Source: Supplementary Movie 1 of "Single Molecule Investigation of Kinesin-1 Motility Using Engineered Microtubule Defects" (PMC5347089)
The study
The authors join separately polymerized, differently coloured microtubules end to end in vitro, so that the junctions (annealed sites, used as models of lattice defects) can be seen by fluorescence, and they examine kinesin-1 motility there.

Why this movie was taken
It is a representative raw image sequence from the single-molecule assay. There are no cells: microtubules of pig brain tubulin are fixed by antibody to a coverslip, with nanomolar GFP-labelled truncated kinesin-1 (K560) and ATP in solution. Blue is GFP-kinesin, imaged by TIRF; green and red are microtubule segments labelled with DyLight 488 and DyLight 649 respectively. An annealed site is where green and red segments meet. Single panel, 150 frames; the supplement says arrows indicate motor motility. Scale bar 1 µm. The frame interval, the direction of motor travel and the lattice type of each segment are not stated for this movie.

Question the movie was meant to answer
How does a single kinesin behave along the microtubule and at an annealed site?

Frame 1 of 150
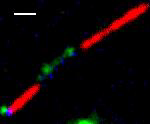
This is a stripped-down transport system: single K560 kinesin-1 motors on a composite microtubule fixed to glass. K560 keeps kinesin's two motor heads and the stalk that pairs them but lacks the cargo-binding tail. From other work, the heads alternate in 8 nm steps toward the plus end, using about one ATP per step and usually following one protofilament, typically for around a micrometre before detaching. An annealed site may interrupt that track through missing tubulin or mismatched protofilament numbers, so the experiment asks whether a motor passes, pauses or falls off there.

Here the track has a DyLight 488 segment about 2 µm long between two DyLight 649 segments, giving two likely annealed sites. The short dim intervals at these junctions could be sparse labelling or channel misalignment, so they do not prove that lattice is missing. Another DyLight 488 spot at the far end of the shorter DyLight 649 segment may mark a third junction, and a compact GFP signal beside it is probably bound kinesin. The fainter GFP-channel signal running alongside the middle segment could be motors or displaced DyLight 488 bleed-through. One frame cannot show whether any motor is walking, or which end is plus.

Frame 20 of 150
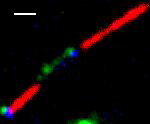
No K560 motor can be followed walking in this interval. A processive run should appear as one spot advancing steadily along the lattice, but the GFP-channel signal beside the DyLight 488 segment brightens and fades at much the same places. By frame 20 it is compact and strong at the segment's end, next to the junction with the longer DyLight 649 segment. That could be a kinesin newly bound or held at the annealed site, but weaker signal was there before, so one bright frame does not establish a pause.

The spot beyond the shorter DyLight 649 segment also stays put. I called it probably bound kinesin, but it is displaced from its DyLight 488 neighbour much as the middle segment's signal is, so shifted bleed-through is an equally good explanation. Stalled or inactive motors remain possible. Faint, brief GFP tints on the longer DyLight 649 segment might be passing motors, but they are too isolated to give a direction.

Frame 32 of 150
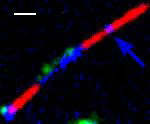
A K560 motor has probably landed on the longer DyLight 649 segment and begun walking. A GFP spot appears there by frame 28 and shifts along the lattice toward the DyLight 488 segment, at the place the authors' arrow marks. It covers roughly 0.2 µm by frame 32, equivalent to about 25 kinesin steps of 8 nm. If the run continues, the microtubule's plus end lies in that direction and the motor has about 1.5 µm to go before the annealed site. From other work, many kinesins would detach before travelling that far.

The band along the DyLight 488 segment does not look like mass motor binding, because the stationary end spot and the background brighten in the GFP channel at the same time. Bleed-through is now the better reading, including for the spot I considered a possible held kinesin. The band reaches both DyLight 649 ends, so the apparent gaps at the junctions are probably channel misalignment, not missing lattice.

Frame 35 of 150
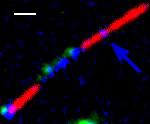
The K560 motor is now clearly in a processive run, moving the same way in each of the last three frames and covering about 0.33 µm along the DyLight 649 lattice. That equals roughly 40 steps of 8 nm and, from other work, about 40 ATP. It has travelled about 0.5 µm since I first picked it up, so the walk I called probable at frame 32 is now well supported. Diffusion along the lattice would be expected to include reversals, and none appear. The plus end should therefore lie toward the DyLight 488 segment.

Progress between frames is slightly uneven, but the differences are too close to localization error to count as pauses. About 1.1 µm of lattice remains before the annealed site, so the junction is still untested. A faint GFP tint near that junction could be a second motor or noise. The band along the DyLight 488 segment has become patchier, with no patch that can be followed walking.

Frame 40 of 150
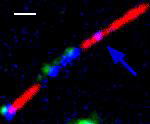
The K560 motor pauses mid-run and then resumes walking in the same direction. It barely advances through about frame 38, holding almost still at frames 36–37, then covers about 0.2 µm by frame 40, close to its earlier pace. The authors' arrow changes at frame 37, probably to mark the halt. Because the motor stays bound and restarts, its heads probably kept hold of the lattice while forward stepping was interrupted.

The pause lies within the DyLight 649 segment, over 1 µm before the visible annealed site, so that junction did not cause it. The lattice there looks thinner and dimmer, perhaps a local defect or a hidden joint between same-label segments, though uneven labelling could look the same. An obstacle such as an inactive motor, or a chance stall, would also fit. About 0.9 µm remains to the junction.

A second K560 is probably walking ahead, on the DyLight 488 segment. One GFP patch there moves about 0.5 µm in five frames in the same direction, while the patch at the entry end stays put. Fixed bleed-through would not travel, although fixed patches along the route blur its exact position.

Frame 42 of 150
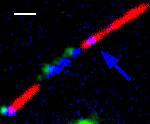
The K560 motor has recovered fully from its pause and is walking briskly toward the annealed site. It advances about 0.17 µm in each of the last two frames, somewhat faster than before the halt, and covers about 0.36 µm in total, or roughly 45 steps of 8 nm. This argues against lasting motor damage and suggests a temporary block or chance stall, after which both heads resumed their coordinated stepping. With localization error and only two intervals, I would not claim a real change in speed.

The motor's run now totals about 1.1 µm, already typical for a single kinesin. The DyLight 649 lattice behind it remains thin and dim now that the motor has moved on, so the motor's own signal did not create that appearance. A local defect there remains possible but unproven. About 0.5–0.6 µm is left, allowing for channel offset, so the junction itself is still untested.

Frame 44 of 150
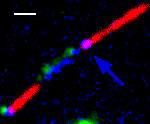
The K560 motor has reached the end of the DyLight 649 segment and may be slowing as it meets the annealed site. It advances about 0.2 µm in the first frame, matching its post-pause pace, but only about 0.08 µm in the next, roughly 10 steps of 8 nm. The GFP spot is stretched along the lattice while moving faster, then compact, as expected if the motor covers less ground during one exposure. A lead head that finds no good binding site ahead, because of missing tubulin or a shifted protofilament, could produce this. One short interval could equally be chance variation, so I would not call it a pause yet.

The run is now about 1.4 µm. Judged within the GFP channel, which avoids the channel offset, the motor's centre is still roughly 0.3 µm short of the DyLight 488 segment's bleed-through. It remains bound and has not crossed.

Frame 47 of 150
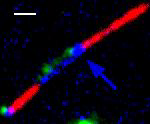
The K560 motor slows only briefly, then steps onward to the annealed site and reaches it still bound. It advances about 0.1 µm by frame 45 and about 0.15 µm by frame 46, then roughly 0.2 µm by frame 47, back at its post-pause pace. The total is about 0.45 µm, or 55 steps of 8 nm. The slow spell began about 0.3 µm or more short of the DyLight 488 bleed-through, so a missing binding site at the junction now looks a poor explanation. A chance stall or a local flaw near the end of the DyLight 649 segment fits better.

By frame 47 most of the GFP spot lies beyond the DyLight 649 signal and merges with the DyLight 488 segment's end bleed-through, after a run of nearly 2 µm. The lead head may already be on the new lattice, but that overlap blurs the motor's position. Passage would need movement farther along the DyLight 488 segment.

The probable second K560 walks about 0.3 µm in the same three frames and reaches the exit end of the DyLight 488 segment, beside the second annealed site. It has left the brighter bleed-through patches behind, so its movement is now easier to trust.

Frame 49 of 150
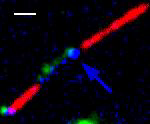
The K560 motor keeps walking through the annealed site and has probably stepped onto the DyLight 488 segment, with no sign of a stop so far. Its GFP spot moves about 0.25 µm over two frames, roughly 30 steps of 8 nm, bringing the run to about 2.2 µm. The spot's rear edge pulls clear of the DyLight 649 segment while the spot overlaps the DyLight 488 end more.

The motor advances less per frame than the 0.2 µm it managed before, and the spot becomes more compact, perhaps because the heads need extra time to find binding sites across the joint. Merging with bleed-through could also shift the apparent centre, so slowing is tentative. Much of the band fades while this spot stays bright, favouring a bound motor over bleed-through alone. Movement farther along the DyLight 488 segment would confirm passage.

The probable second K560 has almost stopped at the exit end, moving less than 0.1 µm. It may be waiting at the second annealed site, where a gap or a shifted protofilament could block the next step.

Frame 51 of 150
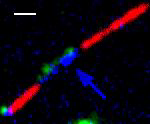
The K560 motor passes the annealed site and is now walking along the DyLight 488 segment. Its brightest part advances about 0.35 µm over two frames, roughly 45 steps of 8 nm, leaving only weak signal at the segment's end. That rules out fixed bleed-through as the explanation for the bright spot. The motor covers 0.15–0.2 µm per frame, close to its earlier pace, so any slowing at the joint was brief.

Because the motor keeps its direction, the two segments probably share polarity, with plus ends pointing the same way. Its heads must have found binding sites across the joint, either on a continuous protofilament or by stepping sideways onto a neighbour; this image cannot resolve which. One passage shows that this site can be crossed, not how often motors fail there.

The run is now about 2.6 µm, with roughly 1.5–1.8 µm left before the next junction. The probable second K560 is still at that junction but dimming, and has not moved onto the shorter DyLight 649 segment. A faint GFP spot on the longer DyLight 649 segment could be another motor landing, but it appears in one frame only.

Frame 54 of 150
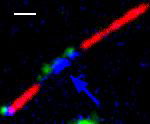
The K560 motor continues its processive run on the DyLight 488 segment, advancing about 0.4 µm in three frames, roughly 50 steps of 8 nm, without reversing. Crossing the annealed site has therefore not left it stalled or caused early detachment: its heads still step in coordination on the new lattice. Weak signal stays behind at the segment's entry end while the bright spot moves away, supporting fixed bleed-through there and a separate motor ahead.

Its advance per frame appears to shrink, from nearly 0.2 µm to about 0.1 µm. By frame 54 the spot is larger and merges with a patch of signal that was already ahead of it, so its centre is uncertain and I would not call this a slowdown. The run is now about 3 µm, with about 1.2–1.3 µm left to the next junction.

The probable second K560 vanishes from beside the second annealed site at frame 52. It had dwelt there for about five frames without a visible crossing, so it probably detached at or near the joint, though bleaching of its GFP would look the same. The possible landing on the longer DyLight 649 segment did not persist, so it was noise or a very brief encounter.

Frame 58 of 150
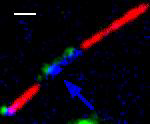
The K560 motor stays bound and keeps walking in the same direction along the DyLight 488 segment, but at roughly half its earlier pace. Its GFP spot moves about 0.35 µm over four frames, around 45 steps of 8 nm, compared with 0.15–0.2 µm per frame just after the joint. Progress is uneven, with the smallest advance around frames 55–56, though intervals that short are close to localization error. The slowing I declined to call at frame 54 is now better supported.

The gradual advance looks like longer waits between steps rather than a full stop. An obstacle, uneven lattice or chance could lengthen those waits; an effect of the joint itself is less likely, since the motor left it at normal speed.

Only a weak band remains behind the motor, with no bright stationary spot, so a second motor held at the frame 54 patch is unlikely. The run is now about 3.3 µm, long for kinesin-1, with roughly 0.9 µm left before the next junction.

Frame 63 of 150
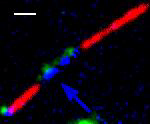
The K560 motor is still bound and moving the same way, but its progress has become slow and halting. Its GFP spot barely shifts from frame 58 to 60, steps ahead by frame 61, hardly moves at 62, then advances again by 63. The total is about 0.25 µm in five frames, roughly 30 steps of 8 nm and less than a third of its pace just after the joint. The net advance without clear reversal suggests stepping with long waits between forward moves, rather than diffusion.

An obstacle or irregular lattice could cause the waits. However, bleed-through from the brighter DyLight 488 at the exit end falls where the motor now is, and could hold back the spot's apparent centre and exaggerate the slowing.

A separate patch persists behind the motor, around mid-segment, where DyLight 488 is dim. It now outshines the entry-end patch, which was the brighter of the two at the start. Another, nearly stationary kinesin is therefore a good possibility, though unproven. The first motor has run about 3.6 µm, with 0.6–0.7 µm left before the next junction.

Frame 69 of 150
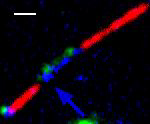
The K560 motor probably pauses again near the exit end of the DyLight 488 segment, then edges forward. Through about frame 67 its GFP spot moves less than 0.1 µm, and the authors' arrow also stays put. By frame 69 the spot has shifted roughly 0.1 µm, about 12 steps of 8 nm, and the arrow moves with it. A motor that waits without clearly slipping back and then restarts has probably kept at least one head on the lattice while forward stepping was blocked or failed by chance.

The halt lies perhaps 0.6 µm short of the next junction, so direct contact with it is unlikely to be the cause. Fixed bleed-through here still limits confidence: the spot shrinks and dims by frame 69, so detachment or bleaching cannot be excluded.

The mid-segment patch stays in place and keeps its brightness, still above the entry-end patch although DyLight 488 is weaker there. Bleed-through should follow the dye, so a second, nearly stationary kinesin on this segment becomes more likely. If still bound, the first motor has run about 3.8 µm.

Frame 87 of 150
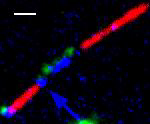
The K560 motor is still bound and has crept up to the second annealed site, where it is probably stalling. It advances about 0.25–0.3 µm by frame 75, roughly 35 steps of 8 nm, then barely shifts through frame 84 and edges forward again by frame 87. The compact GFP spot now occupies lattice that was dark at frame 69, so fixed bleed-through or loss of the motor, which I left open then, is less likely.

The spot abuts the shorter DyLight 649 segment but has not moved along it, and it waits close to where the probable second walker was lost at frame 52. Missing tubulin or misaligned protofilaments could leave the lead head searching for a binding site. However, the slowing began well before this junction, so a worn-out motor or irregular lattice also fits. The run is about 4.2 µm.

GFP flashes at the thick-to-thin transition of the longer DyLight 649 segment, most clearly at frames 83–84 and 87, and is near background between. This is where the walking motor first appeared, so brief, repeated binding there is possible, but no motor is seen to stay or walk.

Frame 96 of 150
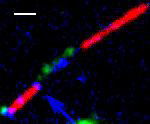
The K560 motor restarts and has probably crossed the second annealed site onto the shorter DyLight 649 segment. Its GFP spot holds almost still through frame 90, then creeps forward at about 0.05 µm per frame, covering roughly 0.25 µm by frame 96. It then overlaps the end of the DyLight 649 lattice, with dark space behind it, after a run of about 4.4 µm. The wait followed by forward movement suggests that the heads stayed bound until a usable binding site was found, perhaps on a neighbouring protofilament. Because the motor was slow well before this joint, I cannot attribute the wait to the joint itself, and channel offset leaves the exact crossing uncertain.

Another kinesin may be ahead: a faint GFP spot on the shorter DyLight 649 segment shifts away from the junction around frames 90–93, then holds and brightens. On the longer segment the flashes at the thick-to-thin transition have largely stopped. A fainter, intermittent signal closer to the first annealed site, seen between frames 88 and 94, shifts about 0.25 µm toward it, perhaps a slow motor.

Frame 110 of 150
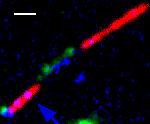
The K560 motor has crossed the second annealed site and is walking along the shorter DyLight 649 segment. It creeps only about 0.05 µm by frame 101 and 0.2 µm more by 105, then advances about 0.3 µm by 108 before slowing again. By frame 110 its GFP spot lies well inside this segment and the entry end is clear, so the crossing I called probable at frame 96 is now well supported. Continued same-direction travel suggests that all three segments share polarity.

The long wait near the joint followed by a faster spell fits a motor whose heads stayed engaged and regained regular stepping, and argues against permanent damage. Whether the joint caused the wait remains uncertain. The run is now about 5 µm. From other work, the same truncated human kinesin-1 averages about 2 µm on surface-fixed microtubules [PMC6783262], so this is unusually long.

The GFP spot ahead inches forward about 0.2 µm and is probably another, slower kinesin. The gap has shrunk from roughly 1 to 0.6 µm, so the leader could become an obstacle. Behind the motor, a GFP spot near the exit end of the DyLight 488 segment shows at frames 98–103, shifts a little toward the second joint and vanishes. It may be another motor lost before crossing, or noise on weak bleed-through.

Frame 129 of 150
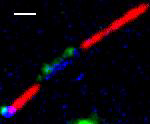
The K560 motor catches up with the probable slower kinesin ahead and then slows sharply. The two GFP spots merge by frames 113–116, while the follower moves at about 0.1–0.15 µm per frame. From frame 117 to 124 the rear edge of the merged signal advances only about 0.1 µm in all, close to the creeping pace the leader had alone. The follower may be queuing behind the leader. From other work, single truncated kinesin-1 motors usually stay bound but cannot pass an obstacle, and only occasionally reach a neighbouring protofilament [PMC6783262]. An irregular lattice or an approaching track end could also slow it.

At frame 125 the rear of the signal draws in by about 0.25 µm, and by 126 the lattice behind is clear. Either the trailing motor moved on to the segment's end, or one motor detached or bleached. If it was one motor throughout and it arrived, its run was almost 6 µm. Once the spots merge, I cannot tell the two motors apart.

GFP signal now sits only at the segment's end, beside the next DyLight 488 spot. One or both motors may be held at a third junction or the lattice end. A fixed signal was already there, however, so detachment or bleaching on arrival fits too.

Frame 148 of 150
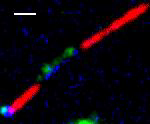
No K560 motor can be followed walking in this interval, so the long run probably ended at or near the far end of the shorter DyLight 649 segment. GFP signal persists there beside the DyLight 488 spot, fluctuating in size, and does not move on. Motors held at a lattice end or third junction would look like this, but so would fixed bleed-through after the motor had detached or bleached.

Another kinesin may have dwelt near the first annealed site: a faint, intermittent GFP tint stays about 0.4 µm inside the longer DyLight 649 segment through about frame 145, then almost vanishes. It does not advance here, so it adds no second test of crossing. The patch near the middle segment's exit end is brightest around frames 131–139 and fades in place, fitting bleed-through or a non-walking binder.

Overall, one probable motor crossed two junctions, with pauses not confined to them, while a probable second walker was lost beside the second junction. These sites are therefore passable, but two motors give no passage rate.

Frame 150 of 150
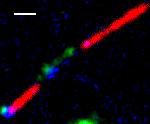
A K560 motor may have just landed on the longer DyLight 649 segment, close to the first annealed site. A compact GFP spot, brighter and tighter than the surrounding background specks, appears in the last frame about 0.25 µm inside the segment's end, where frame 149 shows nothing comparable. Binding from solution would produce such a sudden appearance. It lies near the place where the faint tint lingered until about frame 145, so a re-lit or rebound motor is possible, perhaps at a favoured binding spot, but noise cannot be excluded from one frame. The movie ends before it could walk, so it adds no second test of crossing.

The signal along the DyLight 488 segment only rearranges in place, and the spot at the far end of the shorter DyLight 649 segment stays fixed, as bleed-through or held motors would. The evidence for crossing therefore still rests on the one long run.

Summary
Two-headed K560 kinesin-1 converts ATP into directed steps along microtubules fixed to glass. From other work, alternating heads take 8 nm steps toward the plus end, so joints test whether the next binding site remains reachable. Times are frame numbers because the frame interval is not given.

No walker was traceable at first. One probable motor landed on the longer DyLight 649 segment by frame 28, walked toward the DyLight 488 segment, paused at 36–37, then resumed. It crossed the first annealed site around 47–51 without stopping. It slowed on the DyLight 488 segment from about 54, nearly halted at 63–67, and waited near the second joint from about 75 to 90. It crossed by 96–110, caught up with a slower kinesin at 113–116, and slowed to that motor's pace. The signal drew in to the segment's far end by about 126, after almost 6 µm if one motor made the whole run. Whether it then detached, bleached or stayed held is unresolved.

A probable second motor walked ahead of it on the DyLight 488 segment, about 1 µm in frames 35–47. It dwelt beside the second joint until 51 and vanished at 52. Shared direction suggests shared segment polarity, with plus ends pointing the way they walked.

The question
The movie answers partly. A single kinesin can walk processively without clear reversals, pause and restart (frames 32–42), and pass an annealed site with little or no delay (47–51). At the second site, one motor waited before crossing (75–96), but it had already slowed on the preceding lattice. Another probable motor was lost there (47–52) without a visible crossing, by detachment or bleaching. Pauses were not confined to junctions.

Two probable motors give no passage, pause or detachment rate. DyLight 488 bleed-through and channel offset blur positions along the middle segment, and the lattice structure at the joints is not visible.

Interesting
The second joint may be harder to cross than the first. One motor vanished there, another waited, and a third brief spot faded just short of it (98–103). Confidence is low, because bleed-through lies nearby and the waiting motor was already slow. Many motors on this one microtubule, matched with electron microscopy of both joints, could test it.

The walker's pace fell steadily inside the DyLight 488 segment, from nearly 0.2 to about 0.02 µm per frame (51–67), then partly recovered beyond it (105–108). A mid-segment patch that outshone the dye pattern suggests another, nearly stationary kinesin. Local lattice, crowding or dye density could slow stepping. Confidence is moderate for slowing, low for cause. Compare many motors on segments with swapped labels and a spectrally separate motor tag.

The walker may have queued behind the slower kinesin (117–124), as expected if kinesin-1 rarely sidesteps. Confidence is low, because the spots merge. Two-colour motors, sparse labelling and bleaching-step counts would test this and whether one motor made the whole run.

